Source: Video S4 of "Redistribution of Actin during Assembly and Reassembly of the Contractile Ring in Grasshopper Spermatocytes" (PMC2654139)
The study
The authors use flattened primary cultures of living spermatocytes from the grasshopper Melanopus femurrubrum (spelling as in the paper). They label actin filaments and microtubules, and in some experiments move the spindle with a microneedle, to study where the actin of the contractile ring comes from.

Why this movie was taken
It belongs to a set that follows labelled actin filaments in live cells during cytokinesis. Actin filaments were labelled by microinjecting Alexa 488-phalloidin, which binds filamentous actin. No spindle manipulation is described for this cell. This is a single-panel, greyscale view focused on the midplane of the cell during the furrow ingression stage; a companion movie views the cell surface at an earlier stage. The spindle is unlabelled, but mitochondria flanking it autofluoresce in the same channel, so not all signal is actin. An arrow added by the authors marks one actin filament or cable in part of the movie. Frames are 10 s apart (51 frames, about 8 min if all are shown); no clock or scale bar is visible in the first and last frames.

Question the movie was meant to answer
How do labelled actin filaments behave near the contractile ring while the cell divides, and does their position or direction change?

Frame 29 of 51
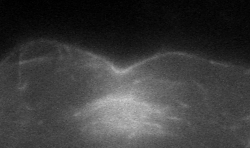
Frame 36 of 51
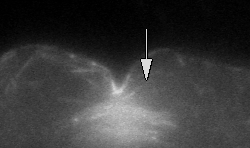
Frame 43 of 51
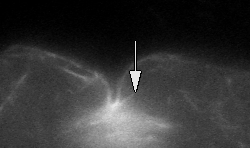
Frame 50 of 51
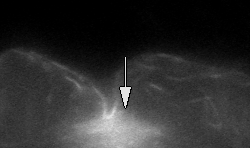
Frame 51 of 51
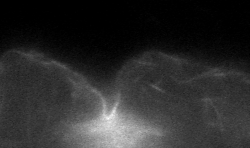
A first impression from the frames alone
A cortical actin spot on the left shoulder approaches the furrow, a left-side counterpart to the equatorward movement in the right half. Seen: a compact bright spot on the left cortex closes nearly half of its sideways distance to the furrow base over about 40 s (frames 35-39). It then stops gaining on the base and sinks along the wall with it. Earlier notes found equatorward transport only in the right half and offered one-way surface sliding as an alternative. This spot moves in the opposite direction to that sliding, and to the long left cable that later drifts poleward. Inference: near the cleft, cortex may be drawn in from both sides, while filaments farther out on the left follow a different movement.

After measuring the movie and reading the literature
Actin spot creeps slightly towards the cleavage furrow
In one dividing grasshopper sperm-forming cell, a single bright actin spot on the left cell edge moved towards the furrow and then paused, but most of the apparent approach came from the edge bending and the small remainder fits ordinary flow of the cell's surface layer.

What cannot be tested comes first. The right shoulder of this cell is hidden by the authors' arrow from frame 33, so the claimed left-right comparison cannot be made here. There is one focal plane and no membrane marker, so the cause of the movement is untested.

The observation itself is sound. One compact spot on the left outer cortex, far above interior noise, can be followed from frame 30. Its sideways gap to the furrow base falls by 46% between frames 35 and 39, or 43% with an automatic base, then stays near 14 px (hand base) while the spot sinks.

As a cleft deepens, its walls steepen, and any mark on the shoulder nears the midline without moving along the cortex. That accounts for most of what was seen. Measured along the contour, the approach over frames 35-39 is 3.5 px with the hand-read base; straight-line distances give 4.8 px with that base and only 1.9 px with the automatic one. Over frames 30-38 it is 6-9 px, and with the automatic base frames 30-33 show none. The remaining movement is small and its size depends on how the base is defined. It is probably real: spot and base move in opposite directions in frames 35-39, the gap to an outer speckle, which needs no base, widens from 21 to about 25 px, and the track beats 60 of 60 shifted controls. At most it is about 0.6 um/min (scale by eye).

Brightening at the sharpest bend does not explain frames 30-39, because the bend lies nearer the cleft; from frame 40 the two converge, so later frames are weak. A tilted cable passing through focus cannot be excluded.

The idea that filaments farther out on the left move differently is not supported: one outer speckle is stationary, and at frames 44-47 three left peaks approach the base together.

In Video S7, the one other contour measured, 1 of 4 cortical quadrants moves clearly towards the furrow (6 of 6 time blocks), two are weak or mixed and one shows nothing. Of ten hand-started tracks, six go in, two go out and two are flat. Entry from both sides of one furrow is therefore suggested, not established.

The paper shows this cell in Fig 3B without marking the spot, but describes flow of actin from polar to equatorial cortex. In C. elegans, cortex is known to flow into the ring from both sides, unequally. Nothing beyond one more example remains.

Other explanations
1. Shape change alone (no movement along the cortex): about 12%. It explains most of the sideways closure. It does not predict the widening gap to the outer speckle or the 6-9 px fall over f30-38, but the fall over f35-39 with the automatic base is only 1.9 px, near the reading error.
2. End of an inclined cable moving through the focal plane: about 10%. For: inner cables merge with the spot from about f42. Against: compact and on the outer contour for ten frames. Cannot be excluded from one plane.
3. Edge-on brightening at the sharpest bend: about 6%. Against: over f30-39 the bend lies 16-28 px from the base and the spot 35-43 px, where curvature is low. For: they approach each other from f40 and nearly coincide at f45.
4. Whole-field drift: about 2% for f30-39; plausible for f39-44, when spot and base both move left.
5. The reader's left/right contrast, with outer left filaments following a different movement: not supported. The outer speckle is stationary, not poleward, and at f44-47 three left peaks approach the base together (35.5 to 29, 56.5 to 48, 84.5 to 73.5 px). The long inner cable's poleward drift was not measured separately.

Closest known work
Nearest opened: PMC6063732 (passages), C. elegans zygote: cortex flows continuously into the constricting ring from both sides, with unequal amounts per side, averaged over 93 embryos. Same: cortex drawn into an ingressing furrow. Differs: organism, myosin speckles, far larger sample. What is left as new: only one further example, in a grasshopper spermatocyte; no new principle.
PMC2654139 (source, opened): reports cortical flow and equatorward actin movement in these cells, not this spot.
PMC5117871 and PMC7546906 (abstracts only, not opened): equatorward cortical flow in C. elegans.
The silkworm paper cited by the source as ref 17 was not found in the search.

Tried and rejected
Threshold outlines bridged the cleft because of glare, so their base and arc values were discarded. A first ridge path jumped to the inner cable at f41-44; replaced by an outer-ridge constraint. The automatic base sits left of and above the V tip early and on the right wall from f40; reported as a sensitivity test, not used for f40-44. Right contour of the main movie: unusable, the authors' arrow covers the shoulder from f33, so a left-right comparison in this cell could not be made. Whole-frame phase correlation was dominated by the arrow from f33. Hand-started S7 tracks: 6 of 10 towards the furrow, 2 away (left-down +0.14, right-down +0.38 px/frame), 2 flat; replaced as main evidence by the start-free test in a check. Spot identity after about f44 is doubtful.

